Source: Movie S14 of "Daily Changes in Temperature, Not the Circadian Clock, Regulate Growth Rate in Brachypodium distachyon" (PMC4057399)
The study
The authors film young Brachypodium seedlings with infrared time-lapse cameras and measure leaf length, to test what light cycles, temperature cycles and the circadian clock each do to growth rate over the day.

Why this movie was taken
It is one of two movies of the condition with constant light and a temperature cycle. Wild-type seedlings (accession Bd21-3) in a pot of soil, part of it covered with infrared-absorbing paper, are first kept in 12 h light at 28°C and 12 h dark at 12°C, then in continuous light with 12 h at 28°C and 12 h at 12°C. One side view, black and white; no fluorescent marker. An 880 nm infrared lamp lights the plants, so image brightness does not show whether the chamber light is on. Yellow text gives the chamber light and temperature ("Cold" is 12°C). Images were taken every 30 min; whether every image is in the movie is not stated. No clock or scale bar is visible in the two frames seen.

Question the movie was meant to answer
How does leaf growth behave over the day when temperature cycles but light stays constant?

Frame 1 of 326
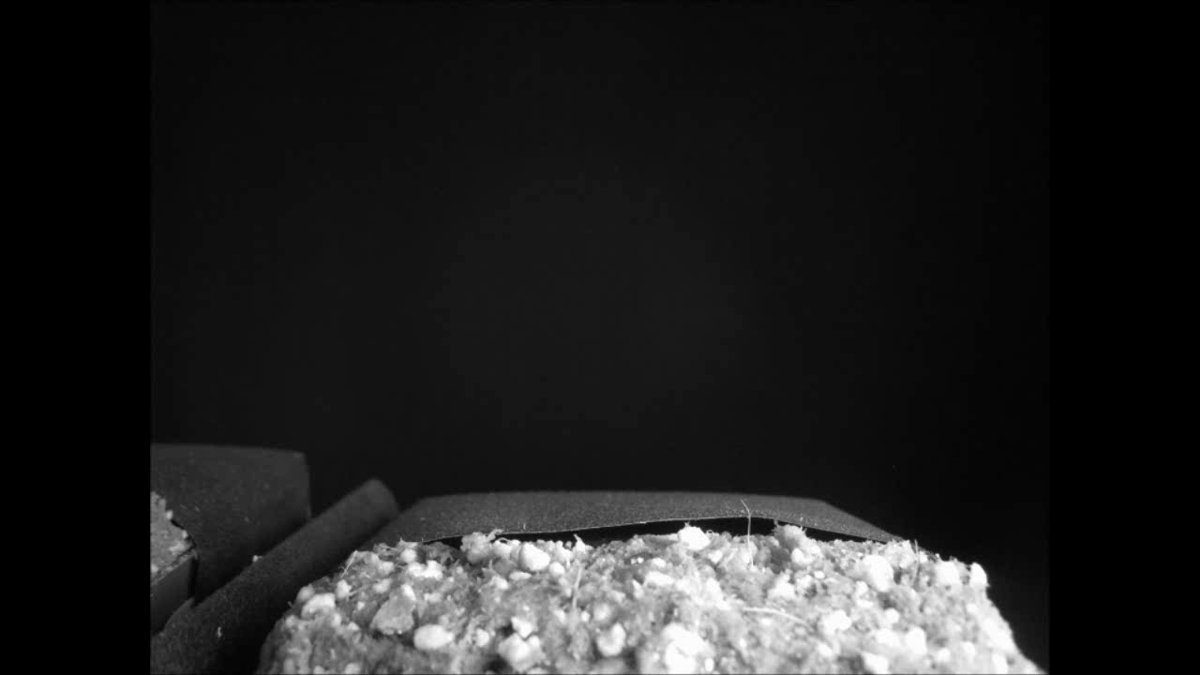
The system is a set of young Brachypodium seedlings, each a grass shoot that lengthens mainly from its base. In grasses generally, cells divide and then expand in a growth zone near the bottom of each leaf, enclosed by the coleoptile or older sheaths, so the exposed blade is pushed upward as mature tissue. Expansion requires water uptake, turgor, wall loosening and a supply of sugar, first from the endosperm and later from photosynthesis. Temperature acts on nearly all of these steps, whereas the circadian clock could gate them by time of day. Holding light constant while temperature alternates between 28°C and 12°C asks whether temperature alone can impose a daily growth rhythm. If elongation changes as soon as temperature switches, direct thermal control is likely; changes that anticipate the switch would favour the clock.

At present no shoot can be identified with confidence above the soil, so the seedlings are probably still germinating or pushing their coleoptiles up through it. A few hair-thin strands stand up from the surface, including a bent one against the paper; they look too fine for leaves and may be awns of sown grains or plant fibres. No condition text is visible, so this frame does not tell us the light or temperature.

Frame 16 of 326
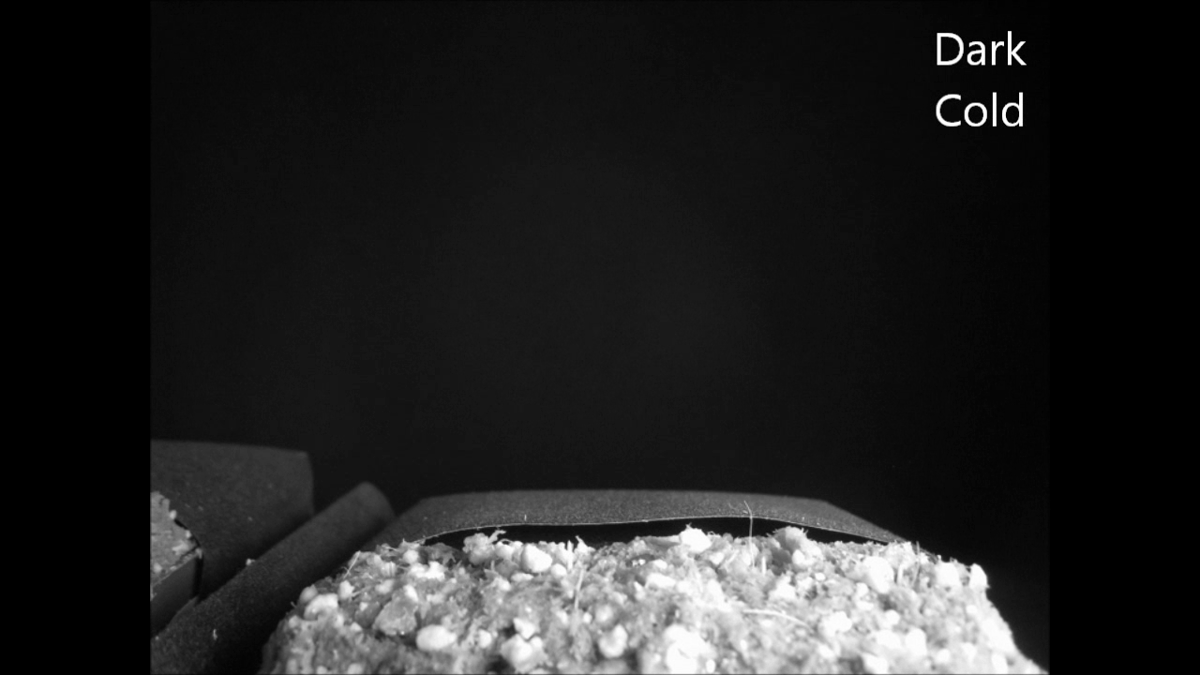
The seedlings have begun to emerge during the warm, lit day and now pass into a cold, dark night. Four pale, slender tips, most likely coleoptiles, slide up between the soil grains without yet standing clear of them: the one beside the bent strand and the middle one within about the first six images, the two nearest the pot edges by about the twelfth. The staggered order probably reflects sowing depth or germination time.

In germinating cereals generally, the embryo takes up water and draws on endosperm reserves as hydrolytic enzymes release sugars, while coleoptile cells expand and carry the tip to the surface. The steady rise seen here, roughly a tip's width or more every few images in the middle shoot, fits such expansion at 28°C. Cooling to 12°C would probably slow both the enzymes and the expansion. Because light and temperature change together, a later slowing could not be assigned to one cue; the test of temperature by itself begins only when the light stays on.

The bent strand has not lengthened through the warm period, which supports its being an awn or fibre rather than a growing leaf.

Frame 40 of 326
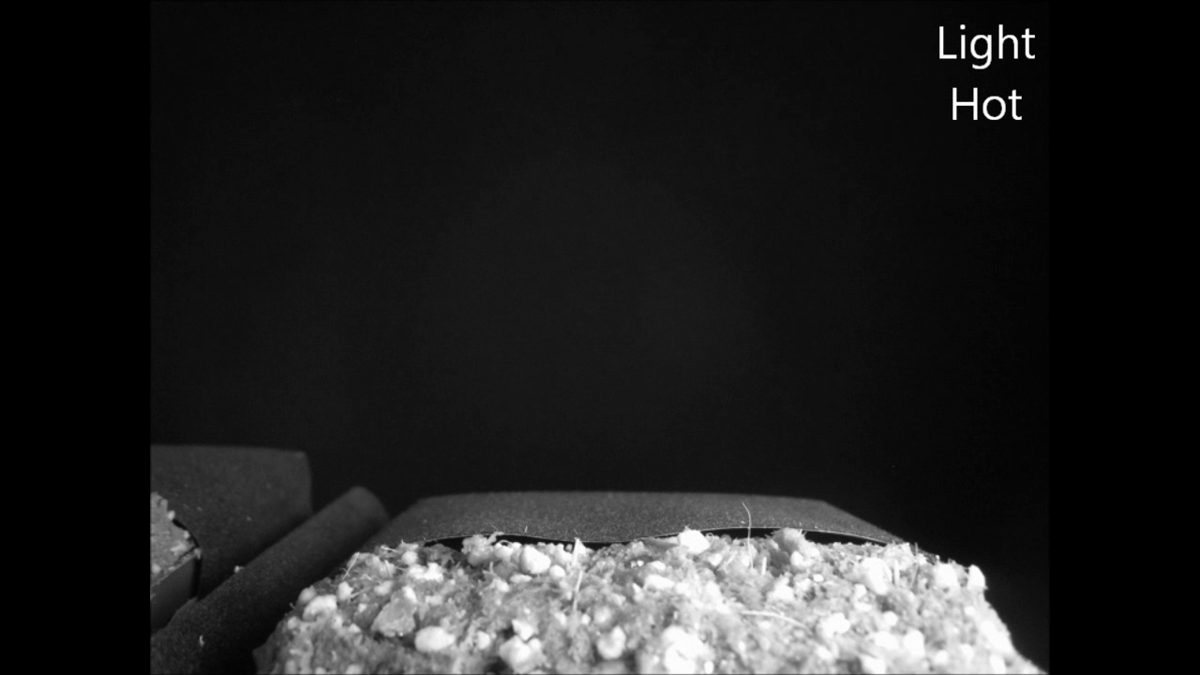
The seedlings have passed through the cold, dark night with their emerging tips almost at a standstill, and are now back in warmth and light. The tip beside the bent strand, which rose steadily in the preceding warm day, gains barely a tenth of that distance overnight; the middle one still creeps up slightly, and the two nearest the pot edges hardly change. At 12°C, slower reserve mobilisation and wall loosening probably limit coleoptile cell expansion, but light fell at the same time, so one cue cannot yet be separated from the other.

Early in the night the middle tip bends sideways until it touches a pointed soil fragment next to it, so the two look like a fork closing into a single point. A living coleoptile probably nutates or grows slightly faster on one side to do this. The bent strand again stays the same length, as expected of dead material.

Rewarming to 28°C should speed reserve mobilisation and cell expansion. Cold and dark lasted 24 images, which matches a 12 h night with every 30 min image kept.

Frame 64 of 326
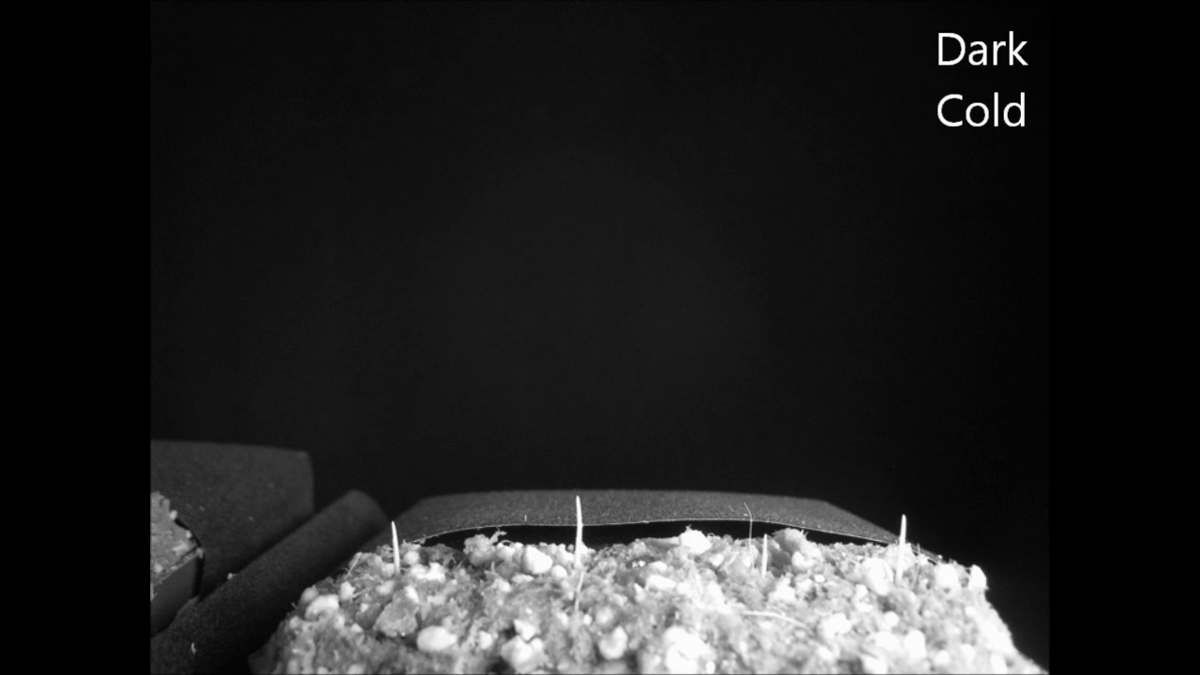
The seedlings resume fast growth in the warm, lit day, and their four slender, pointed shoots now rise clear of the soil. The middle and edge shoots speed up within a few images of warming, the one beside the bent strand only after about seven; the middle shoot more than doubles its height above the soil. So the near-standstill of the night was reversible, as expected if 28°C again speeds wall loosening and the use of endosperm sugars.

The first leaf is probably already leaving its coleoptile. On the middle shoot, a small shoulder appears just below the tip about ten images after warming and at first rises with it. It then stops, while the tip keeps climbing at an even pace. A leaf grows from its base and would carry such a mark upward, so the shoulder is probably the coleoptile tip, now at its final height, with the first leaf sliding out through it. A soil particle could look similar, but it too would have to sit on tissue that no longer grows.

Cold and dark have only just begun, and the next frames will show whether the emerging leaves slow. The bent strand still has not grown.

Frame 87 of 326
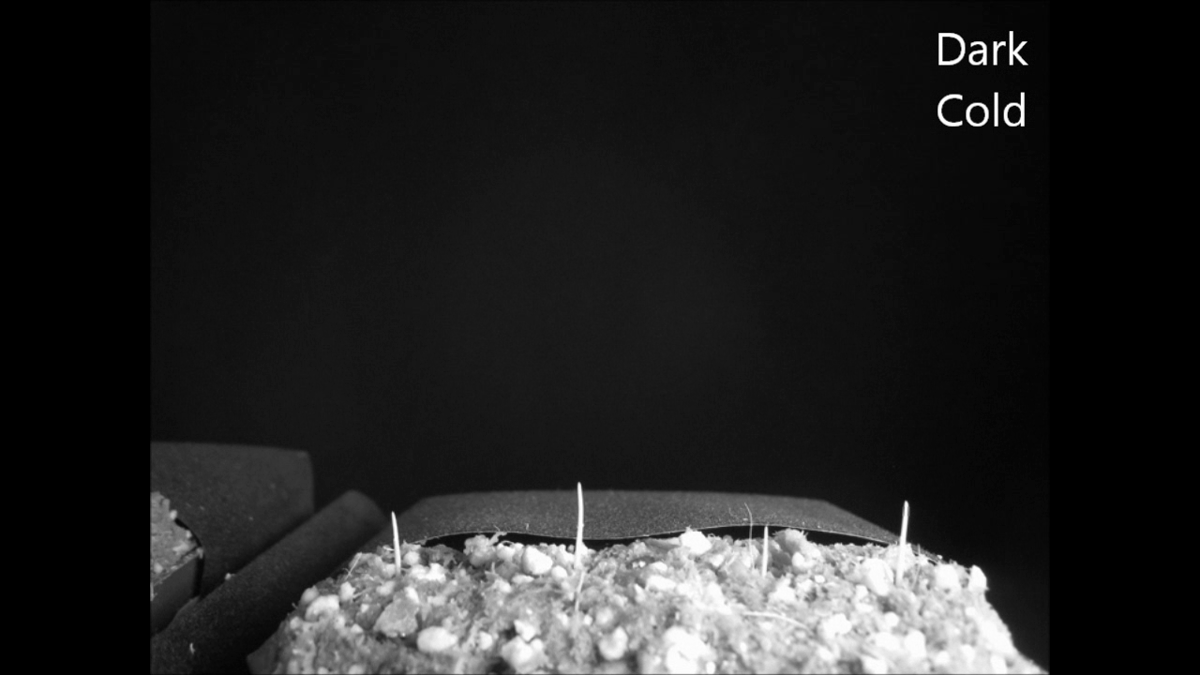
The seedlings keep elongating through the cold, dark night, but much more slowly than in the warm, lit day. The middle shoot adds only about a fifth to its height, and the two edge shoots gain a similar share. Growth is slow almost from the first frames of this interval and stays nearly even, with no visible halt and no clear speeding up before dawn.

The shoulder on the middle shoot does not rise at all while the tip above it does, so the growing organ is probably the first leaf, pushed up through a coleoptile that has finished elongating. At 12°C, slower metabolism and wall loosening probably limit cell expansion in the basal growth zone of that leaf, while turgor and sugar still support some growth. Light and temperature changed together, so darkness or a clock effect could contribute, and the leaves could also be slowing with age. Rewarming will help: quick recovery would argue against ageing.

The shoots remain single and pointed, with no blade visibly unfolding, and the bent strand still does not grow.

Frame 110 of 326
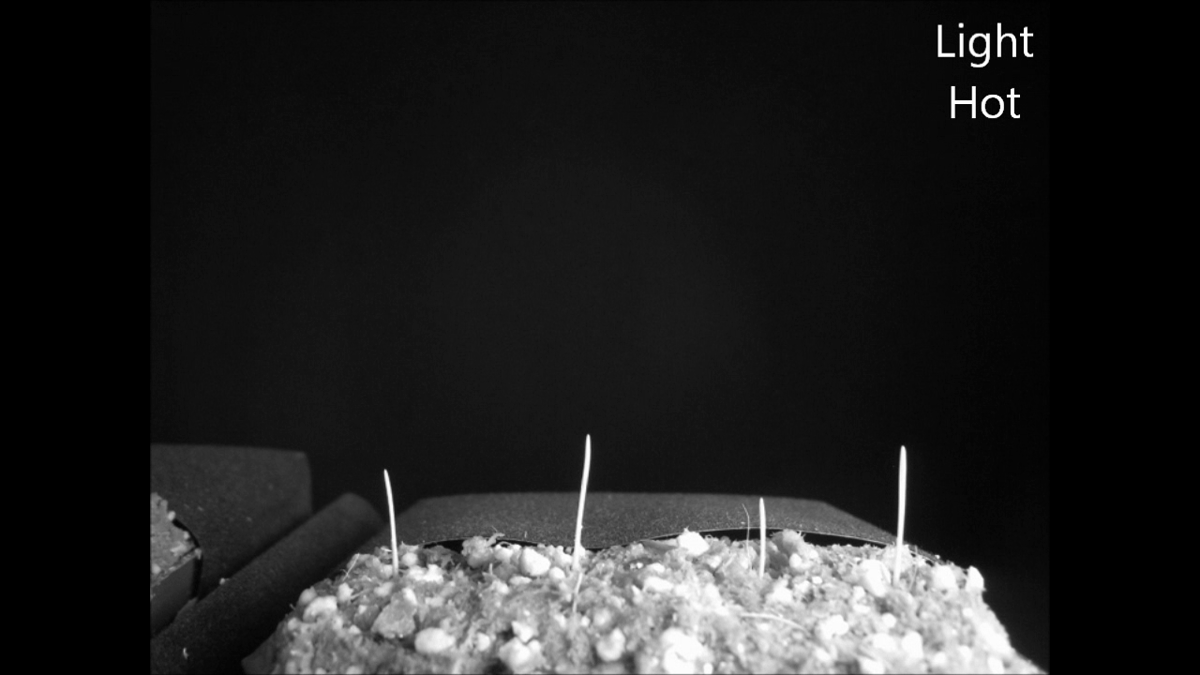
The seedlings recover fast elongation with the return of warmth and light, so the slow night was a reversible brake and not ageing of the first leaves. All four shoots speed up within about four frames of the switch, then grow at a nearly even pace; the middle one rises three to four times faster than overnight. The shoot beside the bent strand gains least, while the strand itself stays the same length.

Recovery this fast probably reflects existing cells in the basal growth zone resuming expansion as 28°C speeds metabolism and wall loosening, since making new cells would take longer. Both cues changed together, however, so light or a clock timed to dawn is not excluded.

The coleoptile shoulder on the middle shoot still holds its height, so nearly all the new length is probably first leaf. The right-edge shoot grows broader and flatter late in the day, as expected of a rolled blade beginning to loosen once it is free of its sheath. The middle and left-edge shoots now lean in opposite directions, which suggests nutation or uneven growth across each leaf more than bending toward one shared light.

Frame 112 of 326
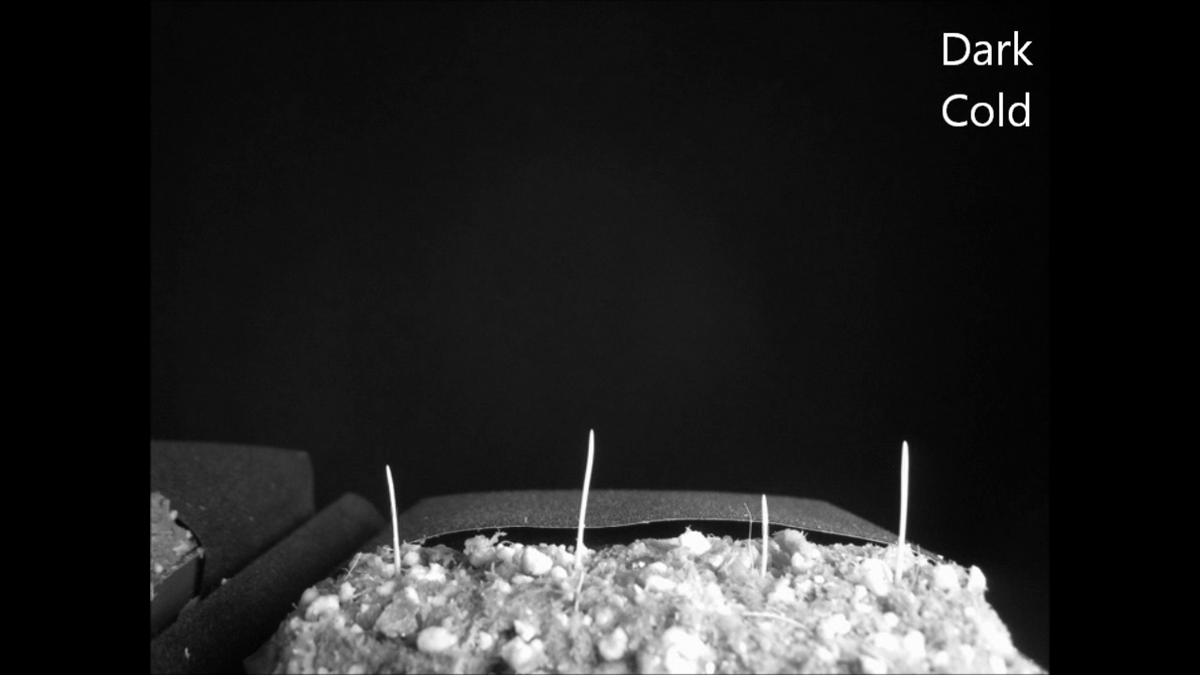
The seedlings have just entered another cold, dark night and their leaves are still rising at close to the warm rate. Across the last warm image and the first cold one, the middle shoot gains about 3% of its height, roughly what an hour of warm growth had been giving, and the other three also rise. The soil shifts far less than this, so most of the gain is real elongation; the spread between single images is uneven, because the setup moves slightly at the switch.

A short carry-over like this is expected if temperature sets the rate, because the soil around the basal growth zones cools more slowly than the air, so their cells would keep loosening walls and expanding for a little while. All four shoots stay single and pointed, with no sudden loss of turgor such as wilting.

If 12°C directly limits metabolism and wall loosening, elongation should fall within the next few images, as it did last night. A drop here would still not separate cold from darkness or from a clock timed to dusk.

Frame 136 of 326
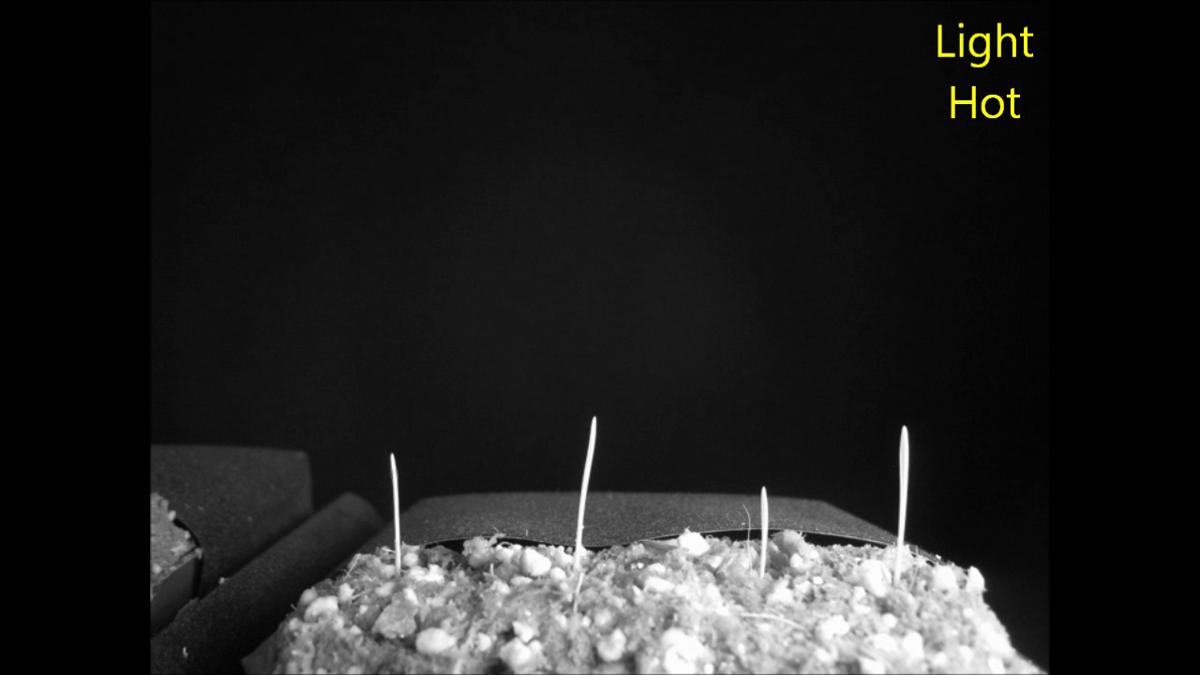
The seedlings slow again through a second visible cold, dark night of leaf growth without stopping, so the brake recurs with each combined drop in light and temperature. All four shoots lengthen by only about a tenth overnight. Growth is nearly even after the first few images, with no visible acceleration before dawn, so there is no sign of a clock anticipating rewarming, although a small change could escape measurement. At 12°C, reduced metabolism and wall loosening probably slow cell expansion while enough turgor and sugar remain to sustain it.

The left-edge shoot straightens a little while the middle one leans slightly further, supporting slow nutation or uneven expansion over a shared light response. The right-edge shoot is broader below its tip and shows fine lengthwise edges, probably because the rolled first leaf is loosening as it widens, though a turn toward the camera could add to this. No blade has clearly unfolded. Light and warmth have only just returned, too recently to show renewed fast growth.

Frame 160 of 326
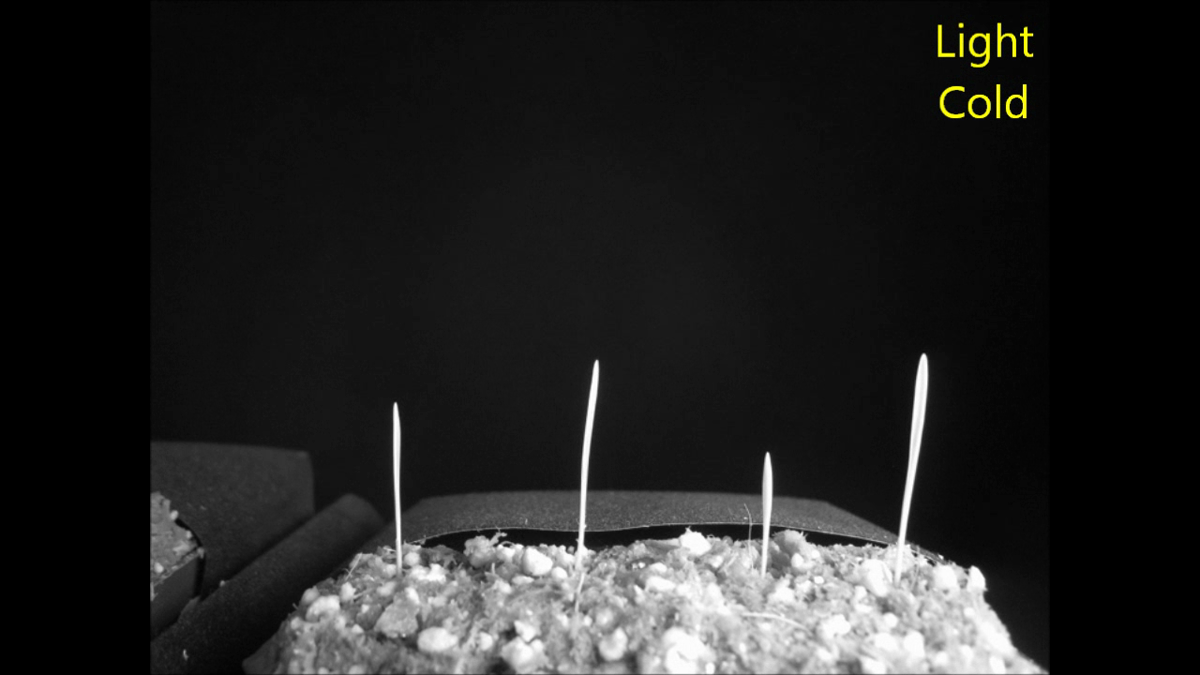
The seedlings resume fast growth in warmth and light and now enter the real test: temperature has dropped while the light stays on. The four shoots grew roughly 35 to 45% taller over the day, and the middle one added about four times as much as last night. Growth starts a little slower over the first four frames, then runs nearly even, so cells probably regain full expansion as tissue and soil warm. The cold has only just begun and elongation has not clearly fallen.

First leaves account for this growth. The right-edge shoot, which overtakes the middle one, and the shoot beside the bent strand both widen above a narrow base, which suggests blades loosening as their cells expand; this makes last night's alternative of a turn toward the camera less likely. The right-edge leaf also leans outward.

If growth slows in this lit cold, darkness is not needed for the brake, though a clock timed to dusk would still be possible.

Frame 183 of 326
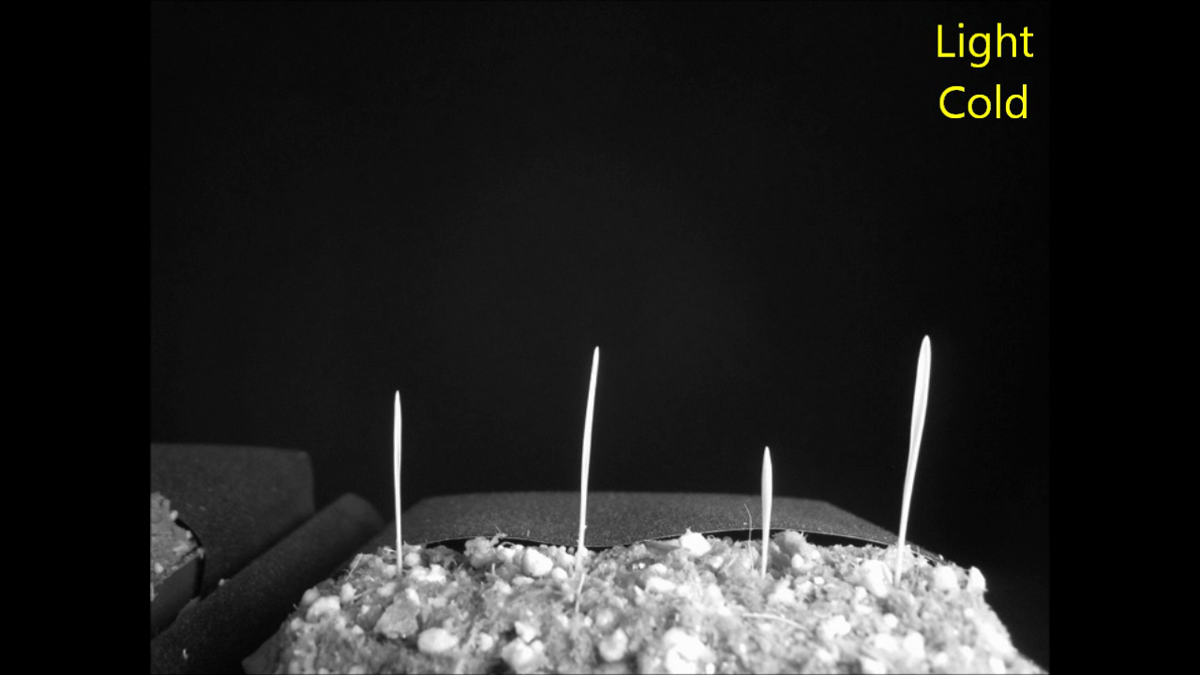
The seedlings keep growing in the lit cold but at a much lower rate, so darkness is not needed for the brake. The middle shoot lengthens by about 7% across this cold phase, roughly a quarter of its gain in the preceding warm day and close to what it added in the previous cold, dark night. The right-edge leaf gains about 8%, and the shoot beside the bent strand least.

Growth is slow from the first few frames and nearly even after that, with no clear acceleration toward rewarming. That early, sustained drop fits 12°C directly limiting metabolism and wall loosening in the basal growth zone. Continued light does not restore growth, so sugar supply is probably not the main limit. A clock timed to dusk is still possible, because the cold arrives at the usual hour of night.

The shoots stay upright without wilting, so turgor is probably maintained, and no blade has fully unfolded.

